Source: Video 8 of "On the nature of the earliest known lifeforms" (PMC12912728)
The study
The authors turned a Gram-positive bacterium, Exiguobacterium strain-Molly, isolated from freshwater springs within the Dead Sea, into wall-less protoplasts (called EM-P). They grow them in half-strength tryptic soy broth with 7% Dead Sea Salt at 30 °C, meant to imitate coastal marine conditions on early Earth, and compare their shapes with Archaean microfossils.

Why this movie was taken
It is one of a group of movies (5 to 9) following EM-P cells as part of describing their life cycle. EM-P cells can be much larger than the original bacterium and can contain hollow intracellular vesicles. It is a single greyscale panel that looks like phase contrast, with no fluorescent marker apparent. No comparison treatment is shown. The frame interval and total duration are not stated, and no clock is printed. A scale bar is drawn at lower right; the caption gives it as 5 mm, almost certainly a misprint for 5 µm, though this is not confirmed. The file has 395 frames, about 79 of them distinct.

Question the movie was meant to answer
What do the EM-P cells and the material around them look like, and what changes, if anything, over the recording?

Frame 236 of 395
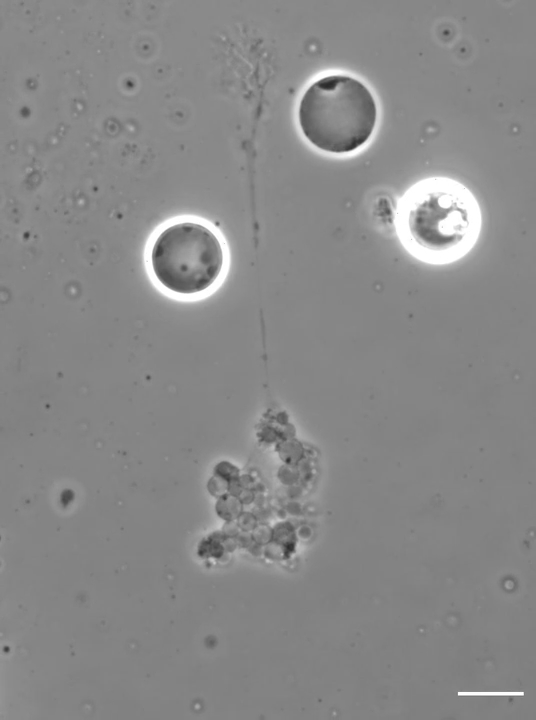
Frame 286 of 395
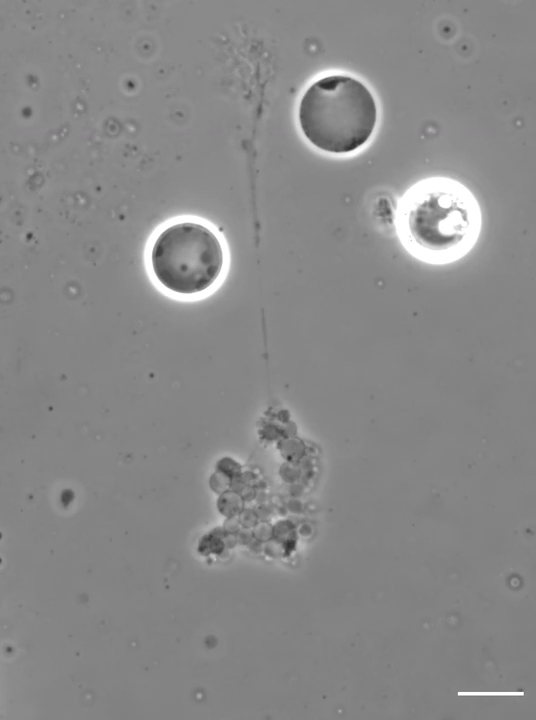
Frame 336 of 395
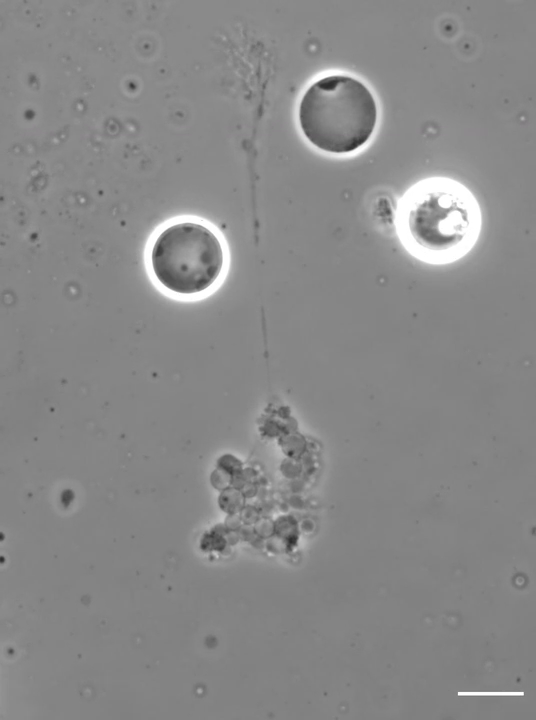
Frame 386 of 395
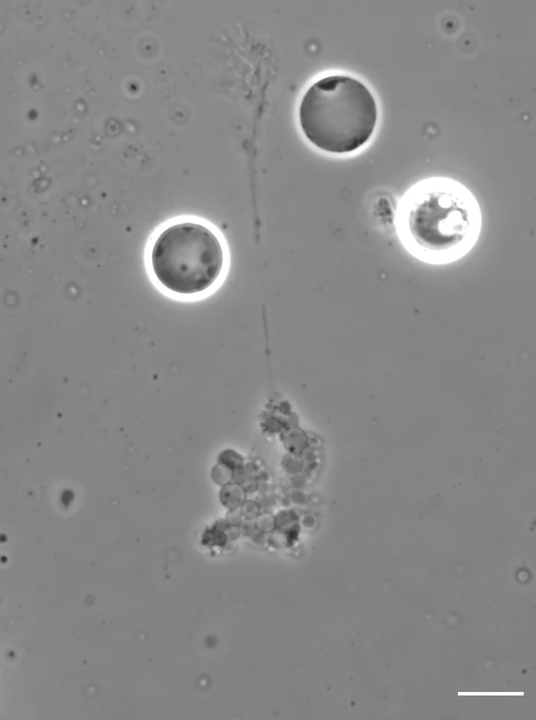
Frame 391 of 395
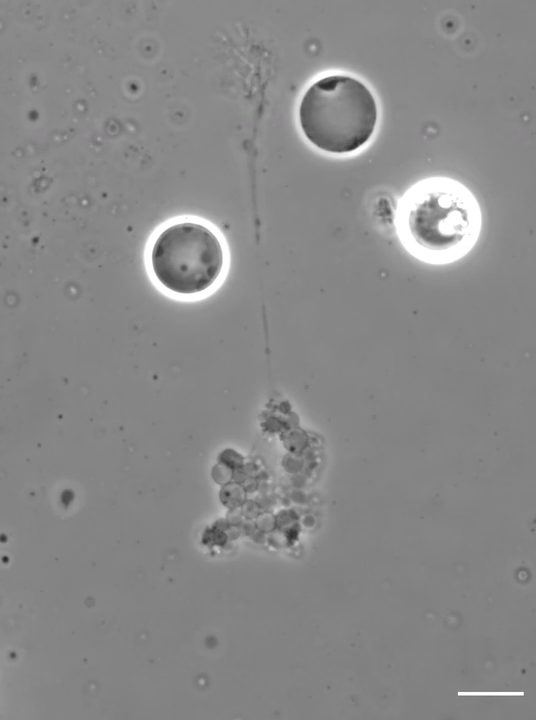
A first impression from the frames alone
Possible handover from flow to strand recoil: a nearby free particle stops advancing while the cluster keeps going. Seen in frames: up to about frame 101 this particle advances faster than the cluster tip. From about frame 212 it almost stops moving along the strand axis. By frames 336 to 391 it slips back slightly while still moving sideways, so it is not stuck to the glass. The cluster meanwhile advances by roughly a further fifth of a scale bar and the strand stays straight. Bodies on the bright-body-cell side still advance late on. Inference: an early flow-dominated phase may give way to a later phase in which recoil of the strand contributes more, within a spatially uneven flow. The notes averaged the particles, which hides this crossover. One particle is weak evidence, because it may lie at another depth.

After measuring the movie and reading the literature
Stalled particle does not prove strand recoil takeover
In one recording, a loose speck beside a tethered clump of vesicles from a burst cell stops while the clump creeps on, but most other loose specks near the clump roughly keep pace with it, so the speck mainly shows that the surrounding fluid moves unevenly.

A wall-less bacterium has burst, leaving a cluster of vesicles on a thin strand running to a brush of debris. In video 8 the cluster moves towards the brush. The first reader saw one free particle outrun the cluster, then stall, and proposed a handover from flow to strand recoil.

The decisive tests, cutting the strand and measuring depth or tension, cannot be done on this file. The cause is therefore untested.

The particle behaves as described: -2.15, -0.68, -0.26 and +0.10 +/- 0.19 px per distinct frame in successive quarters, against -1.63, -0.86, -0.36 and -0.48 for the cluster. It still jitters, so it is not stuck, and the stage is steady. The backward slip is within noise.

A stalled particle would indicate a handover only if other fluid near the cluster also stalled. From frame 211, 18 of 20 mobile particles within about 180 px across the strand keep pace within one standard error, and their mean is -0.42 +/- 0.04 against -0.41. Those at the left edge have stopped: 14 of 19 are clearly slower. The stalled particle fits this uneven flow; an unknown depth may contribute.

Several measurements go the other way. In frames 301-391 alone only 5 of 19 near particles equal or exceed the cluster, with mean -0.33 +/- 0.07 against -0.48. A linear flow fit makes fluid slower than the cluster in three windows, including the first; curved fits remove this except that in frames 201-301 they make the fluid faster. At frames 301-361 the cluster speeds up to -0.54 and the strand shortens twice as fast, while right-side particles average -0.23 +/- 0.05. The curved fit, -0.42 [-0.58,-0.25], still contains the cluster's speed. A late recoil spurt is possible, but there is one, and it comes well after frame 212.

Strand shortening itself is plain. It falls from 220 to 184 px between two marks, fastest at the start, and the traced part stays straight. Strand shortening was thus already under way before the particle stalled. That the strand carries tension is inferred.

Videos 6 and 7 show the same cells with the cluster moving outward, and video 9 is nearly static, so there is no independent repeat.

The figures opened, including Figure 2 and Appendix figures 6, 7 and 33-35, show such strands only as stills. The nearest known case is T. cruzi dragged on anchored membrane nanotubes and returning when flow stops. Only the setting is new.

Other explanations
(1) Late recoil contribution, chiefly at frames 301-361: for, cluster speeds up to -0.54, strand shortening doubles (-0.0008 to -0.0016), near particles average -0.33 +/- 0.07, right side -0.23 +/- 0.05, 4 of 20 near particles equal the cluster. Against, 14 of 20 are within one s.e., quadratic fit -0.42 [-0.58,-0.25] contains -0.54, and the 5 particles below average -0.54 +/- 0.11. Only one spurt, and not at frame 212. About 20%. (2) Strand recoil drives everything and drags the fluid: for, straight strand, graded shortening from the start, linear fit. Against, near particles in frames 1-101 average -1.75 +/- 0.13 against -1.63, with 9 of 13 at least as fast. About 12%. (3) Particle at another depth: untested, compatible with the best explanation. (4) Sticking or stage drift: rejected, about 1-3%.

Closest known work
PMC10032539 (opened): T. cruzi cells in a flow chamber are dragged on surface-anchored membrane nanotubes and return near their starting position when flow stops. Same: body on an anchored strand that shortens as flow falls. Different: imposed flow, living parasite, thinner tube, estimated force. What is left as new is only the setting: one debris strand from one lysed bacterial protoplast, with flow uncontrolled. PMC10963365 (opened): same group's EM-P reproduction paper; membrane tethers and strings, no retraction analysis in passages read. PMC4928115 and PMC8230032 (abstracts only): load-bearing neutrophil tethers under flow. PMC3368840 (abstract only): vesicles as reproductive elements in L-forms.

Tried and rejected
Template tracking of the particle failed (correlation about 0.6, wandering), replaced by blob linking. Regional averages mixed stuck and mobile specks; a jitter filter was added and its threshold, the fit order and a contrast cut were varied. The answer is robust to the filters but not to fit order: linear fits make the fluid slower than the cluster. My earlier wording that fluid matches the cluster in all four windows was too strong, since it holds for the quadratic fit and only marginally in 201-301. The correlation of 0.97 between right-side particles and cluster shows a shared time course, not the driver. In video 7 a similar measure does find a mismatch: cluster +0.9 to +2.4 against side particles -0.2 to +0.7, while 1-4 specks below move at +1.3 to +1.6; depth shear and stuck specks also contribute there.

